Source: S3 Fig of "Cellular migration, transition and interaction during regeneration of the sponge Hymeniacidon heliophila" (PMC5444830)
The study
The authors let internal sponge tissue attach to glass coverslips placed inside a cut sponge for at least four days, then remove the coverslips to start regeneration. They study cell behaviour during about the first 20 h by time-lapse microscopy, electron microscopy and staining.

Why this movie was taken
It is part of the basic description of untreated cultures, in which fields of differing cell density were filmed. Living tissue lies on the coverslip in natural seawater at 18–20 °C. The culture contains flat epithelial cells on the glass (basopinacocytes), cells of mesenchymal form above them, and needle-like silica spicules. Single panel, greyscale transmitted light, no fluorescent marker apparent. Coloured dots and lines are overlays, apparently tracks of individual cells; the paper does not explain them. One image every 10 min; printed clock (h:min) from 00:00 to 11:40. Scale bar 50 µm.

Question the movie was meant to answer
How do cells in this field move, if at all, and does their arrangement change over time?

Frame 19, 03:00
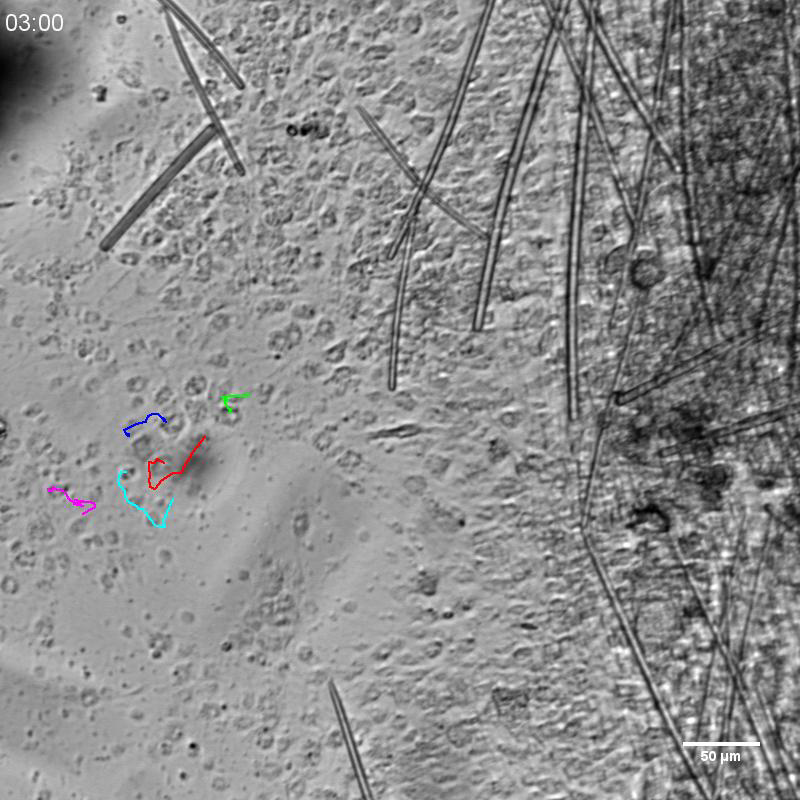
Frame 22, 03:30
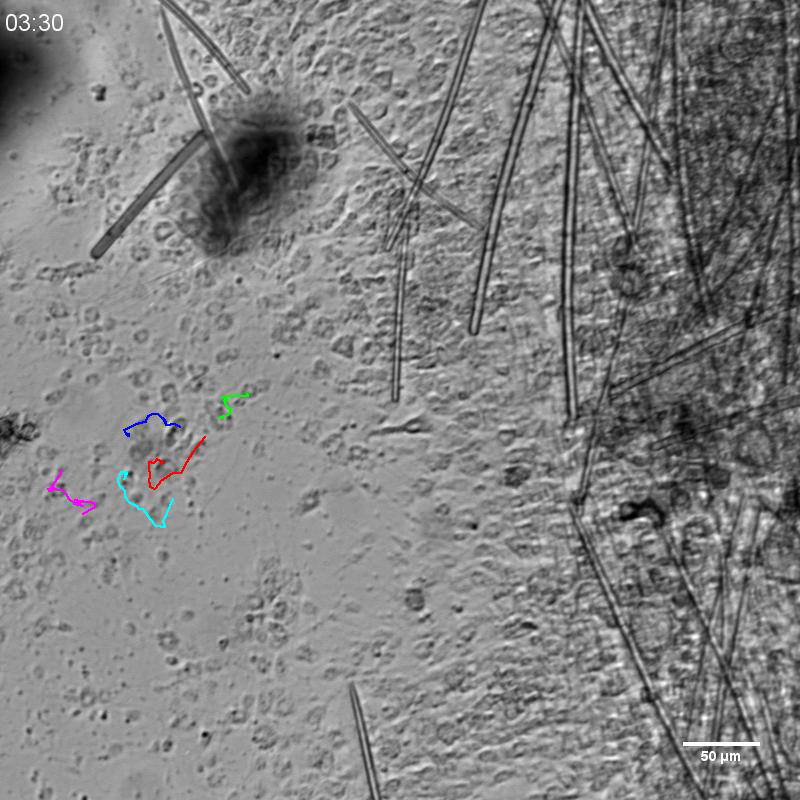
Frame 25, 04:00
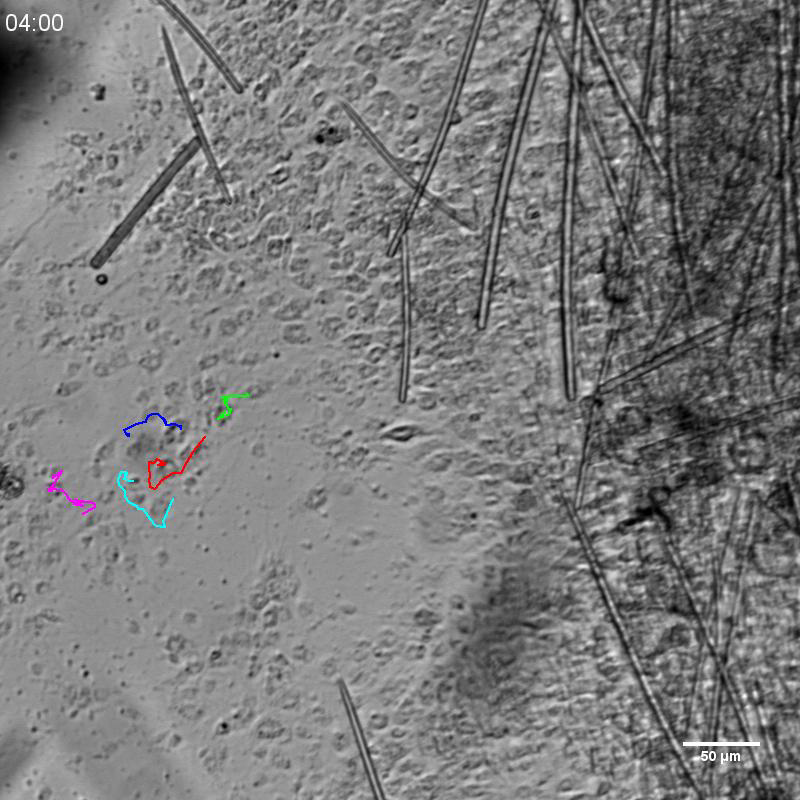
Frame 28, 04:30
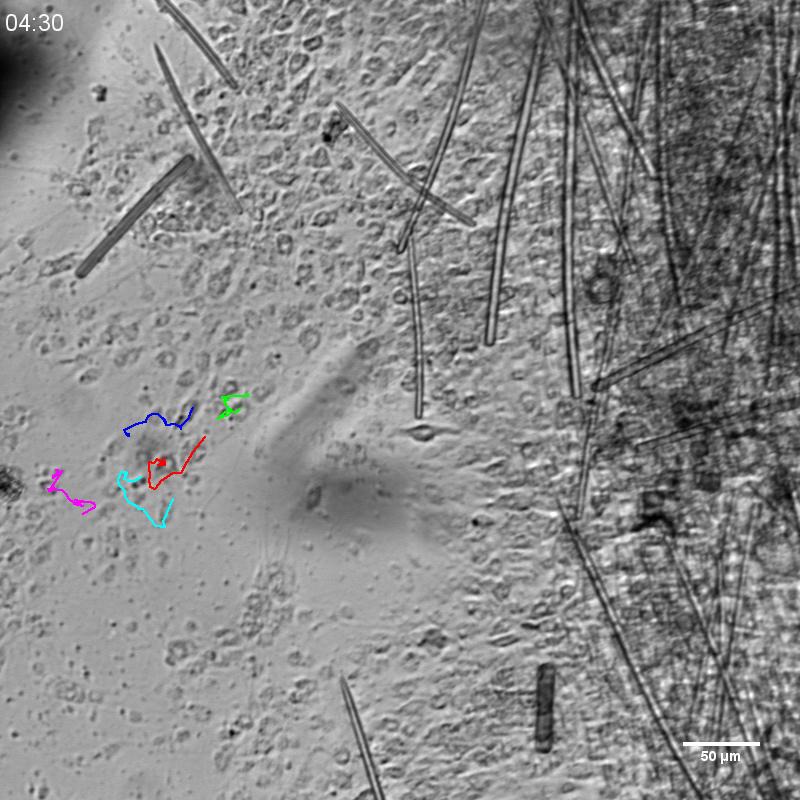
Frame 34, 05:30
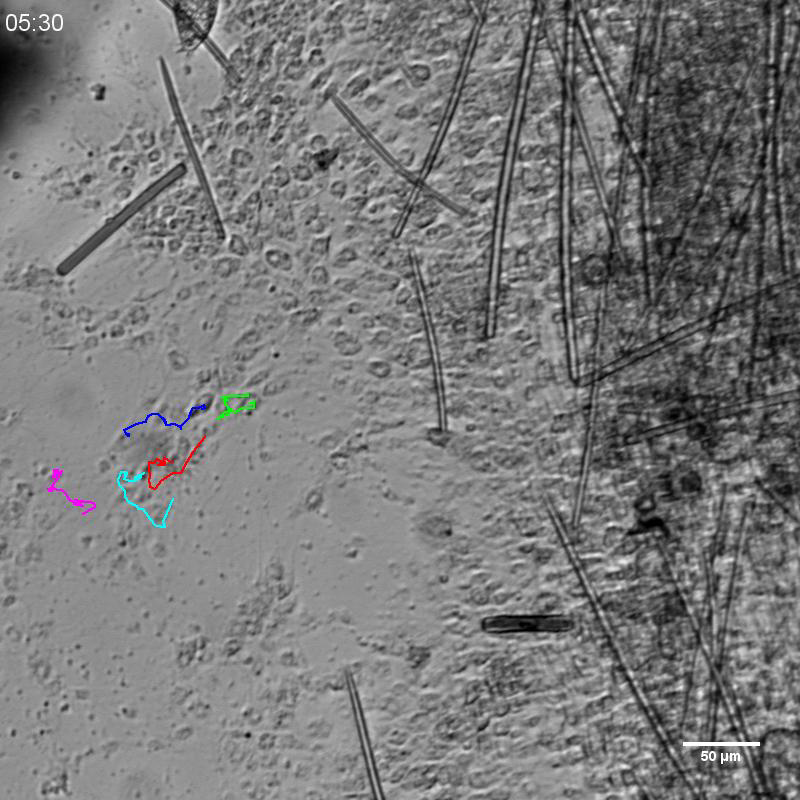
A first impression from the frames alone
Spicule tip and spindle cell close on each other before visible contact, then move as a pair. Seen: the tip and the cell are roughly 25-30 µm apart at 03:00, and the tip comes to lie just above the cell by about 04:40, slightly earlier than the contact time in my notes. Both then shift toward the thick tissue and the cell stays at the tip to the end. Inference: the cell may already have been pulling through an unresolved protrusion or the shared matrix, so the meeting would be active capture of a spicule. Established: specialised cells carry spicules in a freshwater sponge. Tissue flow could also bring the two together.

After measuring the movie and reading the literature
Sliding sponge spicule runs into a spindle cell
In one event in a regenerating sponge culture, the end of a thin glass needle moved down about 27 µm until it met a spindle-shaped cell, and a dark cell stayed there afterwards; a neighbouring needle moved as far without a visible cell of this kind, so the movie does not show that the cell pulled it in.

The culture is a thin sheet of living sponge on glass, crossed by silica spicules near a thick margin. This report concerns one event: one spicule and one cell. The tests that could show cause, such as imaging every minute or removing the cell, cannot be run here.

A spindle-shaped cell arrives from the sparse side at about 01:40-02:10 and settles some 20 µm below the free end of a thin spicule. It stays nearby, its long processes pointing sideways. The spicule then comes to it. Between 03:00 and 05:20 the tip travels 34 µm right and 27 µm down, while the cell goes 23 µm right and only 4.5 µm down. A gap is visible until 04:30; contact is made between 04:40 and 05:10. A compact dark cell remains on the tip to the end, though its identity is uncertain for about four frames.

The event is therefore real and not drift, but the two do not close on each other: the spicule does the vertical closing. And they hardly move as a pair afterwards, 5-7 µm against 32 µm beforehand.

Was the cell pulling? All three other spicule tips followed in the field move at least 27 µm. One of the three, the nearest to the right, makes the same downward move with no comparable spindle cell visible at its tip; the other two retreat. Such movement thus does not need this kind of cell, on the strength of one direct control. Tip and cell steps show no detectable correlation before contact, but with 16 hand-read steps only strong coupling is excluded.

Several measurements speak against simple tissue drift. The tip moves about two to six times as far as measured tissue beside it; tissue and tip moved in opposite vertical directions before 03:00, by a few pixels; a dark speck to the right moved much less than the tip; and sliding nearly stops at the cell. Flow is probably underestimated at 10-min intervals. Cells along the shaft may have moved the rod; they were not tracked.

Cells lie near spicule tips in S2 and S4, and the paper names a spicule tip as a cluster centre. Fig 7 includes this spicule without comment. Spicule carrying by specialised cells is known in a freshwater sponge. My reading, about 65% likely, is that a spicule moved by its surroundings met a cell that stayed on it. Capture before contact is about 10-12% likely. Adhesion and the force source are untested.

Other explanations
1. Active capture: the cell pulls the spicule by an unresolved process or matrix fibre (about 12%). For: the tip outruns nearby tissue; its motion nearly stops at the cell; an anchored cell could pull without moving; the Fig 4F legend describes a collagen fibre linking two mesenchymal cells and a spicule. Against: no link visible; processes transverse; gap widened from 19 to 29 µm over f14-f19; no pre-contact correlation; 1 of 3 other spicules made the same move without a visible spindle cell.
2. Cells along the shaft carry the spicule and the tip cell is a bystander (about 20%; overlaps the best explanation). For: cells line the shaft and the rod moves relative to the tissue. Against: no shaft cell was followed. Not tested.
3. The cell homes to the tip (about 3%). For: it arrived under the tip at 01:40-02:10 and stopped. Against: it did not cross the last 20 µm in 2.5 h.
4. Artefact of drift: excluded. Repeated frames: none (all frame differences large).

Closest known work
PMC6322483 (opened, a check, passages only): nearest. Freshwater sponge Ephydatia fluviatilis; summarises Nakayama et al. 2015 (not read): transport cells carry spicules and basopinacocytes cement them. Same: cells associate with spicules that move in living sponge. Different: named carrier cells building a skeleton; here one moving spicule meets one cell in an adult marine sponge culture and no carrying is shown.
PMC5444830 (source, opened): cells gather at a spicule tip in Fig 6; no spicule motion in the passages read.
PMC13582140 (opened, a check, passages only): same species; spicules align with tips outward over days, and a putative region of collective migration with oriented spicules is marked; no live tracking in the passages read.
Left as new: only the live record of one spicule tip meeting and keeping a cell in this species.

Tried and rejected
Automatic template tracks failed for the neighbouring tip (scores about 0.2-0.5) and slipped for cell and tip near contact; replaced by grid readings by one reader, not blinded. The first flow map was contaminated by the spicule and redone with the shaft masked. Pre-contact coupling: not found. Dark specks as flow tracers: identity uncertain, weak evidence only, and one speaks against simple bulk flow. Searches gave no closer live-imaging paper. Not run: minute-scale imaging, labels, ablation; tracking of cells along the shaft; a chance rate for cells at tips.

